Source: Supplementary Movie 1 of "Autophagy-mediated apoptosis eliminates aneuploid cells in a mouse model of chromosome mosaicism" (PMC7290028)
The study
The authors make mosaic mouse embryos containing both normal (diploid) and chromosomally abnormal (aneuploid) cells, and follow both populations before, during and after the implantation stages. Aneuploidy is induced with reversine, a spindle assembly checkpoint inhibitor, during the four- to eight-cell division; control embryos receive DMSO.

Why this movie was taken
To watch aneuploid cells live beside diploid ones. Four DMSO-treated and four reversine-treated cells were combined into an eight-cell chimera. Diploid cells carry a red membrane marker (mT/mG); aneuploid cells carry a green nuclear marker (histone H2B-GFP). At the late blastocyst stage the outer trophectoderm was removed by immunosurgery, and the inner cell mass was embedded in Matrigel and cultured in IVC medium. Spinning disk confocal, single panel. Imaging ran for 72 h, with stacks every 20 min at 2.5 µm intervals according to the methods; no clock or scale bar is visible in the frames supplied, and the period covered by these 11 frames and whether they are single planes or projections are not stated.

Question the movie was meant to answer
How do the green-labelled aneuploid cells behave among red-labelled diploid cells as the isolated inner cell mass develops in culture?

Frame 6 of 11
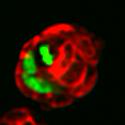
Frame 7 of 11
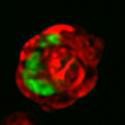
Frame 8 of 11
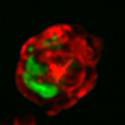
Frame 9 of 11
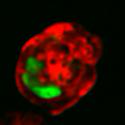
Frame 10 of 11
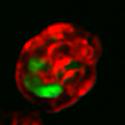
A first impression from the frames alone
Chromatin pieces move to one surface cap, which itself turns from smooth to granular as they disappear. Seen: both frame-7 bodies lie outward of the former plate, just under the cap. In frame 8 the pieces sit within mT signal and the cap, a smooth solid crescent in frames 1-7, becomes broader and uneven; by frame 9 the pieces are nearly gone. Inference: the dead cell may be carried outward and engulfed by specialised surface cells, perhaps primitive endoderm, rather than cleared by inner neighbours. Simultaneous depth change is a serious alternative.

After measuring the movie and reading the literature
Dying cell's DNA pieces pass near embryo surface
In one filmed cell death, the broken-up DNA of an abnormal cell lay just beneath the embryo's outer layer for about 20 minutes and then faded, but at more than one surface site and depth, so disposal by one surface patch is not shown.

The tests that would name an engulfing cell (full stacks, lineage and phagosome markers) could not be run. What follows is one death event in one embryo.

A green-labelled cell condenses its chromatin into a bright bar within a rounded, red-free space (frames 5-6), then breaks into pieces. The first reader noticed the pieces close beneath a thick red surface crescent, which seemed to turn from smooth to granular as they vanished.

The first half holds. The chromatin moves about 13 px outward, from a depth of 20 px to 13 px, with almost no whole-embryo drift. In frame 7 it lies under the crescent: red peaks at y 28-29, green at 37. Green there falls from 21431 to 7972 to 629 over frames 7-9 while living green nuclei keep their signal, excluding bleaching.

The second half does not hold. Frame 8 is uneven by eye and more variable than frame 7 (0.263 against 0.041), but frames 2 and 5, before any debris, reach 0.288 and 0.269. Finer texture declines over frames 7-9. The cap is up to 1.5 px thicker than in earlier frames, a small difference, and frame 7 is 71% saturated. Nor is there one destination: another body lies beside the left surface layer, about 20 px away.

The published Fig 2a shows this cell at three depths. Bodies are brighter and more numerous at z=-1 than z=+1, so they extend beyond the movie's plane; by 03:20 none is visible in any of the three. The neighbouring embryo dims sharply between frames 6 and 8, suggesting a change of section, although frame correlation does not drop. A reviewer asked whether this cell divided and left the plane; the authors answered with these planes and the bodies' small size. Supplementary Figs 2, 3 and 5 show the culture model and end-stage counts, not clearance.

A surface route repeats in 0 of 2 comparable movies. In Movie 2 debris stays deep among inner red cells; in Movie 3 it lies within the epiblast.

The simplest reading is that a cell already just below the outer layer dies, its bodies scatter nearby, and adjacent cells clear them or they pass out of view. Uptake by ordinary neighbours is known: from this paper's Movie 2, earlier live imaging and blastocyst work covering inner and outer lineages. Uptake by outer cells here remains possible but untested. A specialised surface disposal route is not supported.

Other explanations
1. Uptake by outer surface cells, possibly primitive endoderm (0.2 for at least one body; 0.05 for a specialised route). For: 1 of 1 event in this movie has bodies at the inner shoulder of the cap, plus one round body in a dark space by the left surface layer. Against: 0 of 2 other movies repeat it; no closed red ring resolved; no marker; the cell already lay at depth 17-20 px.
2. Division followed by exit from the plane (0.1). A reviewer raised this for this cell. For: bar-shaped chromatin in a rounded, cleared cell, frames 5-6. Against: about four small unequal bodies in Fig 2a; authors' reply on size.
3. Extrusion out of the embryo (0.05). No green body is seen outside the red outline, but only one plane is supplied.
4. Bleaching or display scaling alone (below 0.03). Survivors keep their signal.
Rivals overlap with the best reading and do not sum with it.

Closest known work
Nearest: PMC7290028 itself (opened): same cell and debris; names no surface route. PMC4820631 (opened): live reversine chimeras, aneuploid ICM debris engulfed into an efferosome by a neighbouring control cell; earlier stage. PMC8085119 (opened): apoptotic cells in mouse blastocysts engulfed by neighbouring blastomeres, internalisation in both ICM and trophectoderm, some extruded; not isolated ICMs. PMC13522565 (abstract only, not opened): zebrafish epithelium engulfs apoptotic cells, with basal-surface contact. Left as new: only the unproven idea that outer (presumptive primitive endoderm) cells take up epiblast debris; my title-and-abstract searches found no paper on it, which is weak evidence of absence.

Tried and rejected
Dip counts in the cap, two versions: missed the visible frame-8 unevenness, so unusable. CV, Laplacian texture and thickness: no change specific to frames 8-9, apart from the 7-to-8 CV rise and slight extra thickness in frames 8-11. Bleaching: rejected. Splice or in-plane jump at frames 6-8: shifts under 1 px, correlations 0.875-0.879. Fixed-box debris sum in Movie 2: contaminated by live nuclei, so the image sequence and depth list were used.

